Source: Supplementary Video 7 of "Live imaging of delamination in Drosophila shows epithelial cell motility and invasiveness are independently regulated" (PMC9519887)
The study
Border cells arise in the follicle-cell layer around the germline cells of the egg chamber, leave it as a group and migrate toward the oocyte. The authors film cultured egg chambers of different genotypes and measure cell movement within the cluster and the cluster's front extensions.

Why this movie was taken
Border cell migration is guided by two receptor tyrosine kinases, PVR and EGFR. Here dominant-negative forms of both are expressed specifically in border cells. The movie appears to cover the developmental period when wild-type clusters delaminate (oocyte about 50–70 µm long). Top: merge, with GFP (green/white; apparently UAS-10×GFP driven by slbo-gal4) marking border cells, and magenta probably the dye FM4-64 from the medium. Bottom: apparently GFP alone. Nuclei are seen as GFP-free areas. Anterior is probably left, as in the figures. Confocal, sections 2.5 µm apart, one frame every 2 min, clock 0–60 min; no scale bar.

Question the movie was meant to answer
When guidance receptor signalling is blocked, how do the border cells move within the cluster, and what extensions, if any, does the cluster make, in which direction and for how long?

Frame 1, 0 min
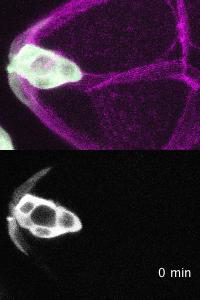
The border cell cluster is still at the anterior pole of the egg chamber, wedged between the large nurse cells and not yet delaminated. Normally, a pair of polar cells secretes the JAK/STAT ligand Upd, which makes about four to eight neighbouring follicle cells switch on Slbo and become motile. These border cells surround the non-motile polar cells, detach from the epithelium and carry them between the nurse cells to the oocyte. Oocyte-derived ligands for PVR and EGFR bias Rac-driven protrusion toward the front, while E-cadherin gives grip on nurse cells and holds the cluster together. Dominant-negative receptors now block that guidance input, testing which movements and extensions persist without it.

Strong slbo-driven GFP marks the border cells, with at least three smaller, dimmer nuclei visible, one in the leading cell. The larger, darker central area is probably polar cell, which lacks slbo-gal4 activity, rather than another nucleus. Weakly labelled, flattened follicle cells flank the cluster, whose rear still touches this layer. The front cell tapers toward the nurse cell junction but shows no long, thin extension in this view. One frame cannot tell whether this blunt tip is an early protrusion or simply a cell shaped by its confined space.

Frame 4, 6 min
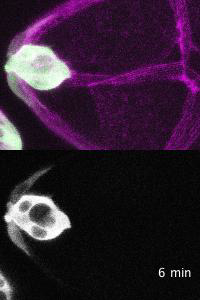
The cluster is shortening instead of delaminating, because its front cell is steadily moving back. The tip withdraws by about an eighth of the cluster's length, far more than the slight drift of the whole egg chamber, while the rear stays attached to the epithelium. The leading cell's nucleus slides rearward until, by 6 min, only a hazy patch remains over the edge of the presumed polar cell. The two other border cell nuclei barely change position, so the front cell is moving relative to its neighbours, possibly slipping above or below the polar cell. Tilting of the cluster out of the section could add to this.

The front keeps only a small, blunt point and sends no long extension between the nurse cells. The merge, which appears to include more depth than the GFP panel, shows none either, so a long process is unlikely to be hidden just outside the section. Retreat itself need not be a receptor defect: the front of a wild-type cluster also draws back for minutes at a time, although it keeps a clear process while doing so. The missing process is therefore more telling than the withdrawal, though six minutes of one cluster is too little to judge.

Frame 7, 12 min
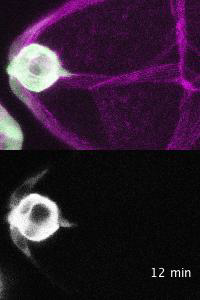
The cluster is rounding up around the polar cell, yet it now sends a thin extension toward the oocyte despite the receptor block. The cell body shortens by about a fifth as the old blunt front pulls back. A faint haze of GFP appears along the front edge at 10 min, and by 12 min a tapered process about a third of the body's length follows the nurse cell junction. Its tip lies beyond the front at 6 min, so it is unlikely to be just a strand left by withdrawal. The deeper merge view contains no such process at 6–10 min and gains it at 12 min as well, which supports real outgrowth over an existing process tilting into the section.

Probably residual or receptor-independent Rac activity drives it, with the nurse cell cleft channelling its direction. The process could belong to the original front cell or to a neighbour replacing it.

The lower border cell's nucleus shifts rearward around the polar cell and blurs as it leaves focus, so cells still reposition, or the cluster turns, while the rear stays attached.

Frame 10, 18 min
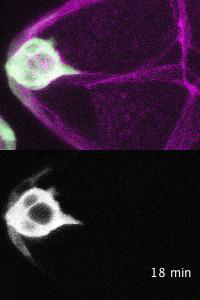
The cluster keeps protruding without normal receptor guidance, but its front process is unsteady rather than advancing smoothly. The process lengthens and broadens at its base by 14 min, loses about half its length by 16 min, then reaches forward again along the nurse cell junction by 18 min. The merge, which appears to include more depth, shows the same loss and recovery, so this is mainly real retraction and regrowth rather than a change of focus. By 18 min the process is brighter in the section and continuous with the tapering front of the body, so more cytoplasm has probably entered it.

A second, short protrusion appears at the cluster's front-lateral edge, faintly at 14 min and clearly from 16 min. Residual Rac activity is probably not confined to one cell, although a wild-type cluster also makes brief side protrusions beside its main process.

The upper border cell's nucleus shifts forward and outward by about a seventh of the body's length between 12 and 14 min. The lower one comes back into view behind the polar cell, and both then change little, so rearrangement slows from 14 min. The rear stays attached, so forward protrusion is not yet producing delamination.

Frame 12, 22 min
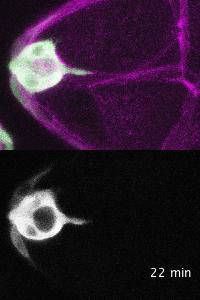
The cluster keeps its front process for at least ten minutes after it appeared, so loss of guidance signalling has not made this protrusion immediately unstable. The process lengthens along the nurse cell junction by 20 min to about two fifths of the body's length, then its tip stalls while it narrows to an even, slender strand by 22 min. The strand thins in the deeper merge view too, so this is a change of shape rather than tilt: probably the tip grips nurse cells through E-cadherin while cytoplasm drains from the base.

The front-lateral protrusion follows a different course: it broadens until the cluster body fills it as a blunt shoulder. The upper border cell's nucleus moves forward beside the polar cell toward this shoulder and blurs, while the polar cell shifts toward the opposite side. The lower border cell's nucleus meanwhile lies farther back than it did at 12 min. This suggests that the upper cell is moving into its own protrusion, and that cells on the two flanks are revolving around the polar cell or the cluster is turning.

The rear edges forward slightly but still meets the epithelium; such a small shift may be drift, and is not delamination.

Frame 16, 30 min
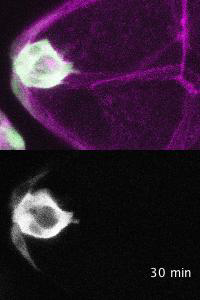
The cluster is now losing its long front process, about 18 minutes after it first appeared, so this extension was fairly durable but not permanent. It is a sharp spike at 24 min; then the tip blunts, the strand thickens, and by 30 min only a stub remains on a broad cone. The merge, which appears to include more depth, shows the same collapse, so the process has been withdrawn rather than lost from the section. The tip withdraws while the body's front edge advances, so cytoplasm probably flows back as actomyosin contracts and the tip loses its grip on nurse cells.

The rear loses its point and rounds forward by several percent of the body's length, slightly more than the egg chamber drifts, but still contacts the epithelium. Shortening may be pulling on the body, without achieving delamination.

The upper border cell's nucleus blurs out of the section at 28–30 min as its shoulder spike fades, but in the merge it stays beside the polar cell. This cell therefore keeps the forward position it gained, without following the spike any farther. The polar cell area stretches, then a second small dark patch appears behind it, possibly its partner or another nucleus entering the section.

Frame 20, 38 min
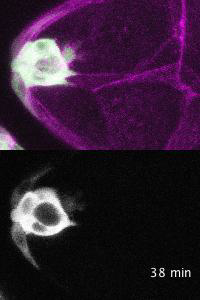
The cluster is replacing its front process instead of extending it, while other sites of protrusion open beside it. The old stub is almost gone by 32 min, about 20 minutes after the process appeared. The front corner then sharpens again, ending at 38 min as a short spike that reaches no farther than the earlier stub. Meanwhile a faint GFP patch with stained membrane around it appears off the front-lateral face at 32 min and enlarges through 38 min. In the merge, which appears to include more depth, it is already continuous with the cluster, so it is a border cell process lying partly outside the section rather than a detached fragment. By 38 min the merge also shows a third, tiny spike at the opposite front corner, absent from the GFP panel. With receptor bias blocked, residual Rac activity is probably free to drive protrusion from more than one cell.

Two border cell nuclei now share the upper flank. One stays beside the polar cell, faint in the section but clear in the merge; the other sharpens near the rear and is probably a different cell coming into view as cells slide or the cluster rolls. The polar cell area rounds up, and the small patch behind it at 30 min does not persist, so it is weak evidence for a partner. The rear narrows but stays attached: renewed protrusion still brings no delamination.

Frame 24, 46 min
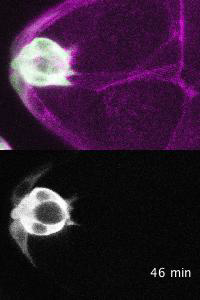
The cluster now runs several short protrusions side by side, as expected if no guidance signal holds one leader. The front spike widens and lengthens from 38 to 44 min, then within two minutes shrinks to a thin remnant as the body rounds. It shortens in the merge too, which appears to include more depth, so it probably lost its grip on nurse cells rather than tilting out of the section; it never reaches as far as the first process and dominates only briefly. In the merge a third process, at the front corner opposite the lateral one, grows as long as this spike by 42 min and then shrinks. A wild-type cluster also makes side protrusions, but beside one long, dominant front process.

The front-lateral patch resolves into branching fingers by 42 min and in the section visibly joins the cluster by 44 min. By 46 min it is a few fine spikes on an outward-bulging front-lateral edge.

The rear-upper nucleus blurs away while the one beside the polar cell, which has kept its place throughout, comes into sharp focus. These are two cells, and the exchange shows the section passing from one to the other rather than one nucleus jumping forward. The cells shift or the cluster rolls, yet the rear remains attached.

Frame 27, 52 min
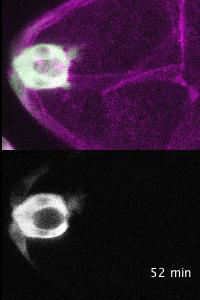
The cluster is now protruding mainly from its front-lateral side, still without choosing a lasting leader. The spike on the nurse cell junction is almost gone by 48 min and briefly returns as a nub, leaving a blunt corner by 52 min. Meanwhile the fine front-lateral spikes give way to one oblique process, which broadens into a hazy lobe angled away from the nurse cell junction. The lobe appears in the deeper merge view as well, where a short process also remains at the opposite front corner, so activity has not left that side entirely. Residual Rac activity is probably still driving outgrowth at both.

The border cell nuclei flanking the polar cell keep their places until 50 min, then fade together as the cluster flattens. That fits a tilt or focus change better than cells swapping positions, and neither nucleus enters the lobe.

The GFP-free centre contains uneven membrane-dye signal, supporting a whole polar cell, perhaps the pair, rather than a nucleus. The rear tapers but remains on the epithelium, and the body does not advance, so delamination has still not occurred.

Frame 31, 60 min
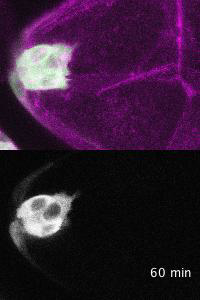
The cluster ends the hour still protruding but undelaminated, so protrusion without guidance input has not become forward travel within this hour. The hazy front-lateral lobe sharpens into a blunt process by 56 min. Its base then widens as the lobe merges into the body, leaving a short cone with a fine spike at 60 min. The lobe lengthens and shortens in the merge too, so entry into the section explains at most part of the change. The opposite front corner also keeps a dimmer process, clearest in the merge, until it shortens by 60 min. Residual Rac activity is probably driving both.

The interior changes faster: a border cell nucleus sharpens on the lower flank at 56–58 min, about a seventh of the body's length ahead of where the lower nucleus lay at 50 min, and then fades. Either the lower cell has moved forward beside the polar cell or another cell has come into view. The GFP-free polar cell area shrinks, and by 60 min two similar dark ovals remain, probably a border cell nucleus and either another nucleus or the polar cell's edge. Such simultaneous changes suggest the cluster is rolling or tilting, although cells may also slide past one another.

The rear loses its point and rounds forward against slight backward tissue drift, perhaps loosening its attachment, but still lies against the epithelium.

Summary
Border cells normally detach from the anterior epithelium by combining cell-cell adhesion, E-cadherin grip on nurse cells and Rac-driven protrusion that PVR and EGFR bias toward the oocyte. With both receptors blocked, this cluster kept protruding and changing shape but did not delaminate within 60 min. That alone is no defect: the study's wild-type cluster takes about an hour and a half to leave the epithelium, and another guidance-deficient cluster in the study does delaminate.

It began tapered, with a border cell nucleus in its front. That nucleus moved rearward by 6 min, and the cluster rounded around the presumed polar cell. A slender front process appeared at 10–12 min, fluctuated, extended along the nurse cell junction by 20–24 min, and was a stub by 30 min. From 32 min a front-lateral process joined shorter front spikes, and by 38–42 min the merge shows a third at the opposite front corner. Several coexisted around 42–46 min; the front-lateral lobe then dominated, leaving a short cone and fine spike at 60 min.

Border cell nuclei shifted along both flanks of the polar cell, while others entered or left focus. The rear stayed against the epithelium, although it rounded at the end. Residual or receptor-independent Rac activity probably drove the protrusions.

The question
Border cells still extend without normal guidance signalling, and toward the nurse cells: first along the nurse cell junction, later also obliquely to either side. What they lack is persistence. The one long process lasts about 18 min, from 12 to 30 min, nearly collapsing at 16 min; later front spikes are short and brief, and side processes last longer but keep changing shape. The same pattern in the merge, which appears to include more depth, shows that most of this is real growth and withdrawal. In the wild-type movie a clear front process is present almost throughout the first hour and reaches about half the body's length, against about two fifths here. Shorter, less persistent front extensions therefore fit loss of receptor signalling, though this compares one cluster with one.

Movement within the cluster continues. The front nucleus retreats (0–6 min). From about 10 to 26 min the upper nucleus moves forward by roughly a quarter of the body's length, then holds beside the polar cell; the lower nucleus moves rearward until about 18–20 min and forward again later. The few nuclei that can be followed in the wild-type movie shift by similar amounts, so no loss of internal movement is evident. Cells revolving around the polar cell and rolling of the whole cluster remain hard to separate; both rotation and neighbour exchange occur in migrating clusters (PMC5382290).

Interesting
First, visible protrusions arise from the face toward the nurse cells, with none clearly from the epithelial side. Nurse cell contact or tissue geometry may supply polarity independently of PVR and EGFR, leaving the receptors to stabilise one process. I am moderately confident in the pattern, less in the cause. Three-dimensional imaging with E-cadherin depleted in nurse cells would test it.

Second, several sites protrude at once after the first process is lost. In migrating clusters, blocking PVR alone suppresses protrusions while blocking EGFR alone increases them (PMC9556596), so the double block may mix weak stabilisation with poor restriction to one cell. Confidence is low; a Rac activity reporter with each receptor blocked separately would test it.

Third, as the first process shortens (24–30 min) both ends of the body move slightly forward, and the rear largely keeps that gain, yet stays attached. Traction may therefore be present but too weak or brief to release the cluster in this hour. Confidence is low to moderate, since the shift is small. Myosin and E-cadherin reporters, laser cutting of the rear contact, and optogenetic Rac activation in one front cell could test this.

